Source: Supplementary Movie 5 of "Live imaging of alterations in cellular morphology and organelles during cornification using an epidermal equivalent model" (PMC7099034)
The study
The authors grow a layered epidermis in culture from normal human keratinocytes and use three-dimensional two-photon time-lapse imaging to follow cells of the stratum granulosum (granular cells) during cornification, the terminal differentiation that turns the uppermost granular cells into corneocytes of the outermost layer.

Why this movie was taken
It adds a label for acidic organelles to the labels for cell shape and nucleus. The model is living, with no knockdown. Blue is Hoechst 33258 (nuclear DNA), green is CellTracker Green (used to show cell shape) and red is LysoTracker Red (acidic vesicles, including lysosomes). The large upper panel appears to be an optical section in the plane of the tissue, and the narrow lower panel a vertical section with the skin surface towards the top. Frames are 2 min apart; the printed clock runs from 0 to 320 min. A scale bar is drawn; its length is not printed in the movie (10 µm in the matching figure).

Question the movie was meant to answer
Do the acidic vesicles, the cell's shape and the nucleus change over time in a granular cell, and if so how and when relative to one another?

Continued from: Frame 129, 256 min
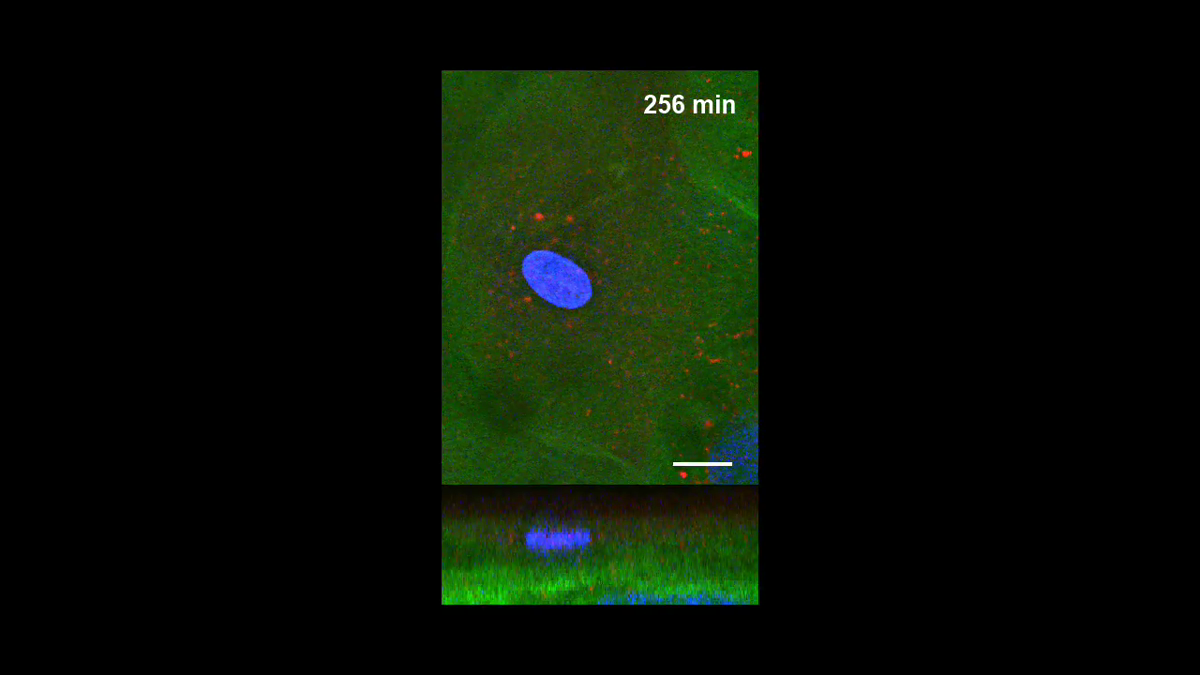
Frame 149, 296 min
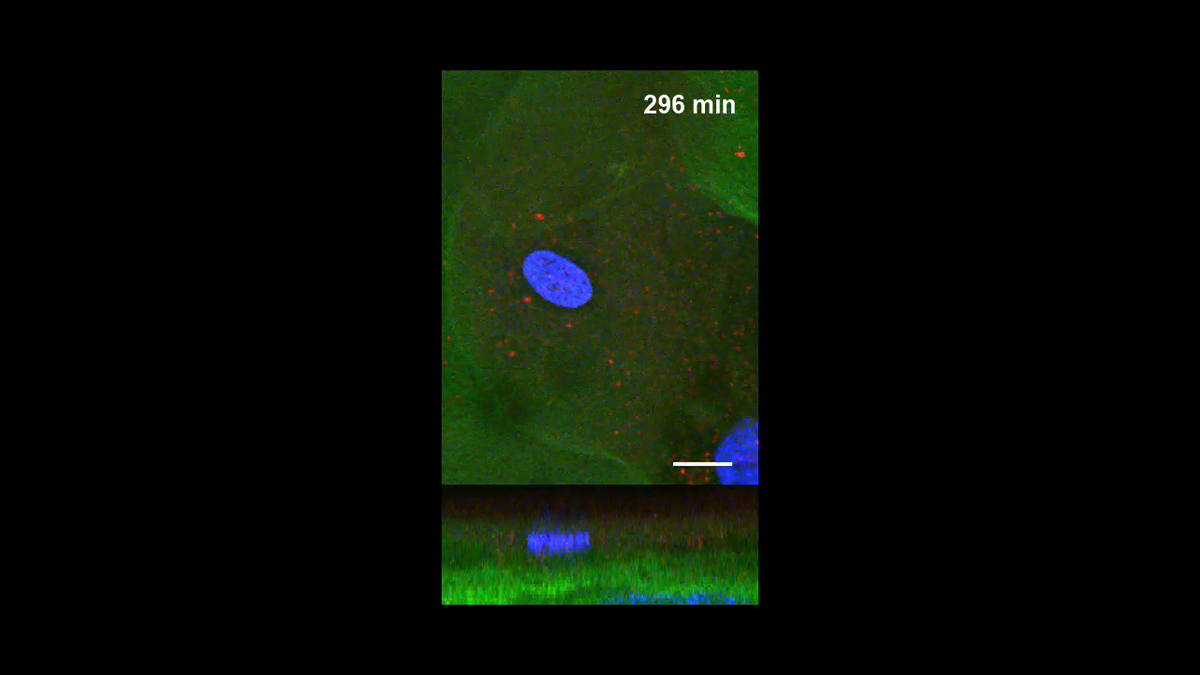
A second granular cell, beside the first, now enters cornification, roughly two hours after it. Its CellTracker signal fades from about 276 min, drops steeply at 290–292 up to a sharp border with a cell that stays bright, and already begins to refill by 296. As before, leakage or quenching by an acidified cytosol could explain the loss. Its nucleus, until now faint and blurred, becomes bright and sharply bounded between 290 and 296. It has probably rounded up into the optical section, as the first nucleus deepened at this stage, though DNA concentration or easier Hoechst entry is possible. Diffuse LysoTracker signal in this cell starts to rise from about 294 min, just after the CellTracker minimum, and the layer beneath begins to rise on its side only, both as in the first cell's collapse. Several LysoTracker puncta beside its nucleus persist, though some dim, so the cytoplasmic change again precedes wholesale loss of acidic vesicles.

The first cell changes slowly. Its surviving puncta stay in place, one near the nucleus fading. Its nucleus narrows a little more, to about 85 µm², and small Hoechst-poor spots become distinct from about 275 min, probably from chromatin reorganising or early local DNA loss; no bulk DNA loss is evident, though the near-saturated display could hide some.

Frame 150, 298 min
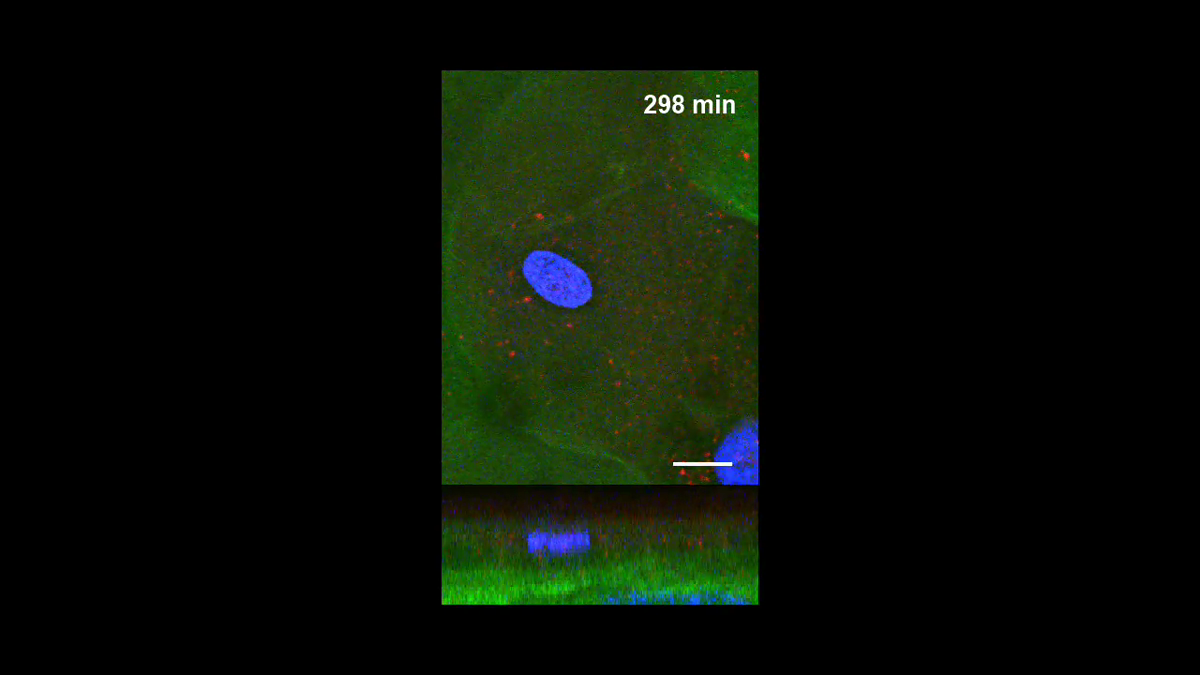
The second granular cell is probably collapsing, within minutes of its CellTracker loss, repeating the first cell's order. Its CellTracker-poor zone fills in further by 298 min, a faint border-like line appears beside its nucleus, and the dark lens in vertical section becomes less distinct. As in the first cell, this is more likely adjoining cells entering the section as it thins than dye returning. The CellTracker-bright layer beneath rises further on this cell's side but not beneath the far side of the first cell, which supports thinning here over a focal shift of the whole field. Diffuse LysoTracker signal climbs again in the same cell, as in the first during collapse, and could be leaked dye or an acidified cytosol. Its nucleus, patchy inside at 296, fills more evenly with Hoechst while its upper edge softens. That fits its surfaces converging on the optical section or DNA becoming concentrated, but its depth is not visible here.

Several LysoTracker puncta beside this nucleus stay bright and nearly still, so acidic vesicles again outlast the cytoplasmic change. A large punctum in the still-bright neighbour shifts position, consistent with a mobile cytoplasm there. The first cell's flattened, mottled nucleus and its few surviving puncta do not clearly change.

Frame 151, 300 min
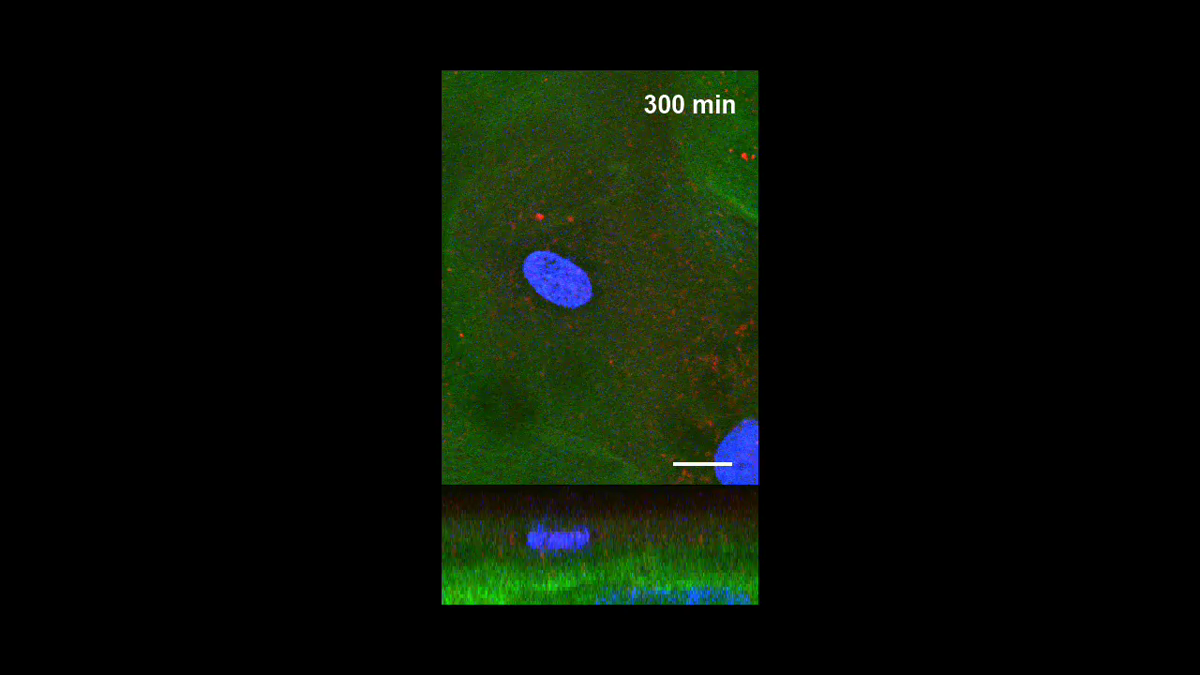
The second granular cell keeps the signs of collapse, but the imaged plane moves in this step, so little new can be read from its vesicles. In vertical section the tissue surface, the first cell's nucleus and the CellTracker-bright layers on both sides all move toward the surface by similar amounts within 2 min, and a deeper nucleus shows more. A movement shared by the whole field is much more likely a focus or stage shift than tissue displaced by one thinning cell.

That makes the acidic vesicles unreliable here. LysoTracker puncta beside the second nucleus dim and blur, while others elsewhere in the same cell newly appear and outnumber them, and several long-stationary puncta in the first cell fade as others brighten. None of this needs acid to be lost or gained. Diffuse LysoTracker signal in the second cell stays raised, and the first cell's haze shows no matching increase, so the shift did not create it.

The second nucleus regains a sharp upper edge and fills evenly with Hoechst near the display limit, so its softening at 298 min was more probably displacement than envelope change. The first nucleus keeps its outline and mottling, with no bulk DNA loss evident.

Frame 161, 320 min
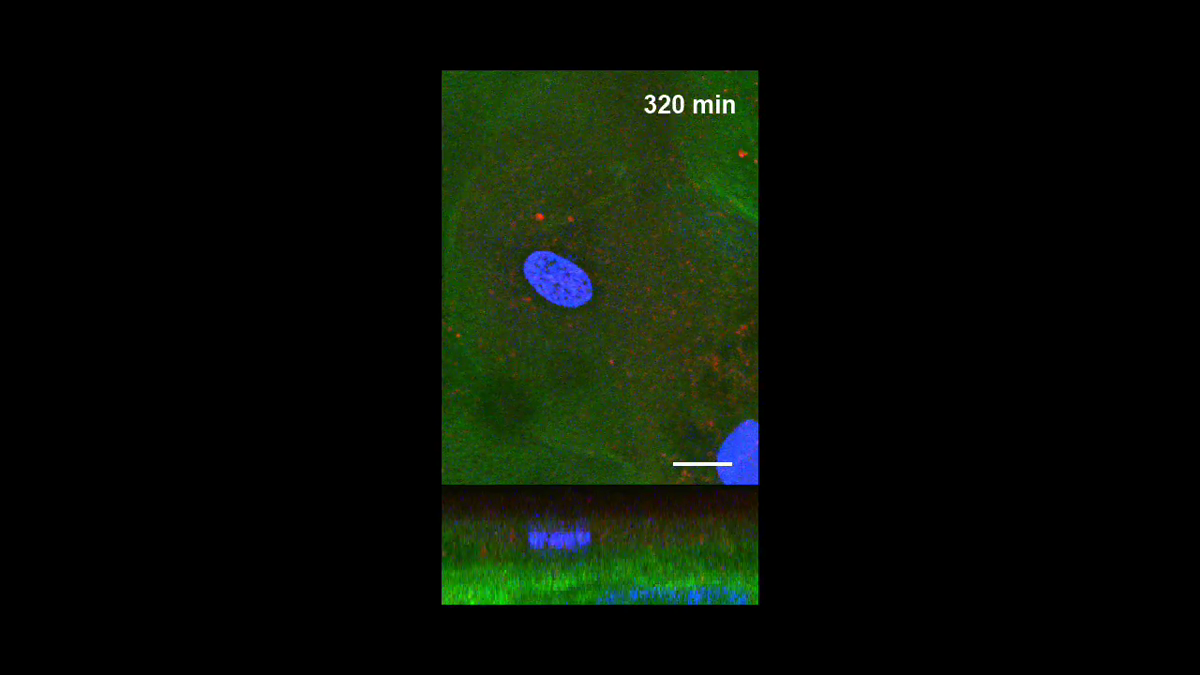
The second granular cell now carries a diffuse LysoTracker signal that levels off by about 304 min at nearly twice its value before collapse, repeating the first cell's change. As there, vesicles may be leaking dye or the cytosol may have become acidic. Loss of the vesicles themselves is not yet clear: puncta around its nucleus stay in place and thin by only about a fifth between 302 and 320 min, no more than puncta in the bright neighbour vary. About 25 min after its steep CellTracker loss, the diffuse rise is therefore plain while bulk vesicle loss is at most beginning. The visible part of its nucleus barely narrows and stays sharply bounded and filled.

In the first cell the last puncta hold, while those of the bright neighbour keep moving. Hoechst-poor spots become more distinct, with gaps in the nucleus in vertical section, while its outline and depth barely change. Slow chromatin reorganisation or local DNA digestion could produce this. Much of the DNA clearly remains more than two hours after collapse, although the near-saturated display could hide a moderate loss, so in this cell DNA clearance is a later step whose end the movie does not capture.

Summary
Granular cells stay alive beneath the skin surface, then convert themselves into flat, dead corneocytes. The first cell here held steady until about 152 min, with acid confined to LysoTracker-positive vesicles and DNA inside a folded, intact nucleus. Its CellTracker signal then dimmed, steeply by 168 min and only in this cell, through dye leakage or quenching by an acidified cytosol. The nucleus rounded and deepened by more than half. By 176 min the cell had collapsed and the nucleus had lost about half its volume, probably through water loss, while Hoechst filled its interior. From 172 to about 182 min a diffuse LysoTracker signal roughly doubled in this cell and then persisted. Distinct puncta began to thin early and mostly faded between about 174 and 216 min. The nucleus finished thinning by about 180 min but kept shrinking in plane, from about 110 µm² to 84 µm² at 320 min. Hoechst-poor spots became clear from about 275 min, yet much DNA remained at the end. A second cell lost CellTracker signal from about 276 min, steeply at 290–292, then collapsed and gained diffuse LysoTracker by about 304 min.

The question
Largely answered for order. In the first cell: CellTracker loss with nuclear rounding (from about 154, steep to 168), collapse of cell and nucleus (170–178) with a diffuse LysoTracker rise (172–182), then fading of most acidic vesicles (to about 216). DNA outlasts all of these. The second cell, only partly in view, repeats CellTracker loss, collapse and diffuse rise, but its vesicle loss is not clear by 320 min. Puncta timing is limited by sudden shifts of the imaged plane at 50–52, 124–126, 184–186 and 298–300 min; the part of the vesicle drop at 184–186 is one of them. The movie does not show complete DNA removal, and LysoTracker cannot separate vesicle leakage or rupture from failed pumping or an acidified cytosol. One full sequence cannot establish cause or typical timing.

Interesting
First, the nucleus deepens and loses its folds just before it flattens; a cell in another movie of this study, with only CellTracker and Hoechst, does the same. Brief swelling or release of cytoskeletal compression could precede water loss, and isolated granular cells gain bulk water early in this death (PMC9102150). I am fairly sure of the shape sequence, not its cause. Measuring nuclear volume with a lamin reporter while altering osmolarity or actomyosin would test this.

Second, diffuse LysoTracker rises before most puncta disappear, and a few immobile puncta survive. Vesicles may leak first, or the cytosol may acidify, as in dying mouse granular cells (PMC10744242), and hold dye; drying, keratin compaction or crosslinking may fix the survivors in place. The order is clear, its basis a guess. A ratiometric cytosolic pH probe, a fluid-phase lysosomal dextran and bafilomycin would separate these; tracking inert particles with transglutaminase inhibited would test the setting.

Third, Hoechst fills the nucleus by 176 min, starting while it is still deep, then Hoechst-poor spots emerge. The fill is roughly what concentrating the DNA into half the volume would give, but easier dye entry is possible; the spots could be reorganisation or local digestion. Both changes are clear, their meanings uncertain. A histone reporter, TUNEL at matched stages and DNase1L2/DNase2 knockdown would help distinguish them.

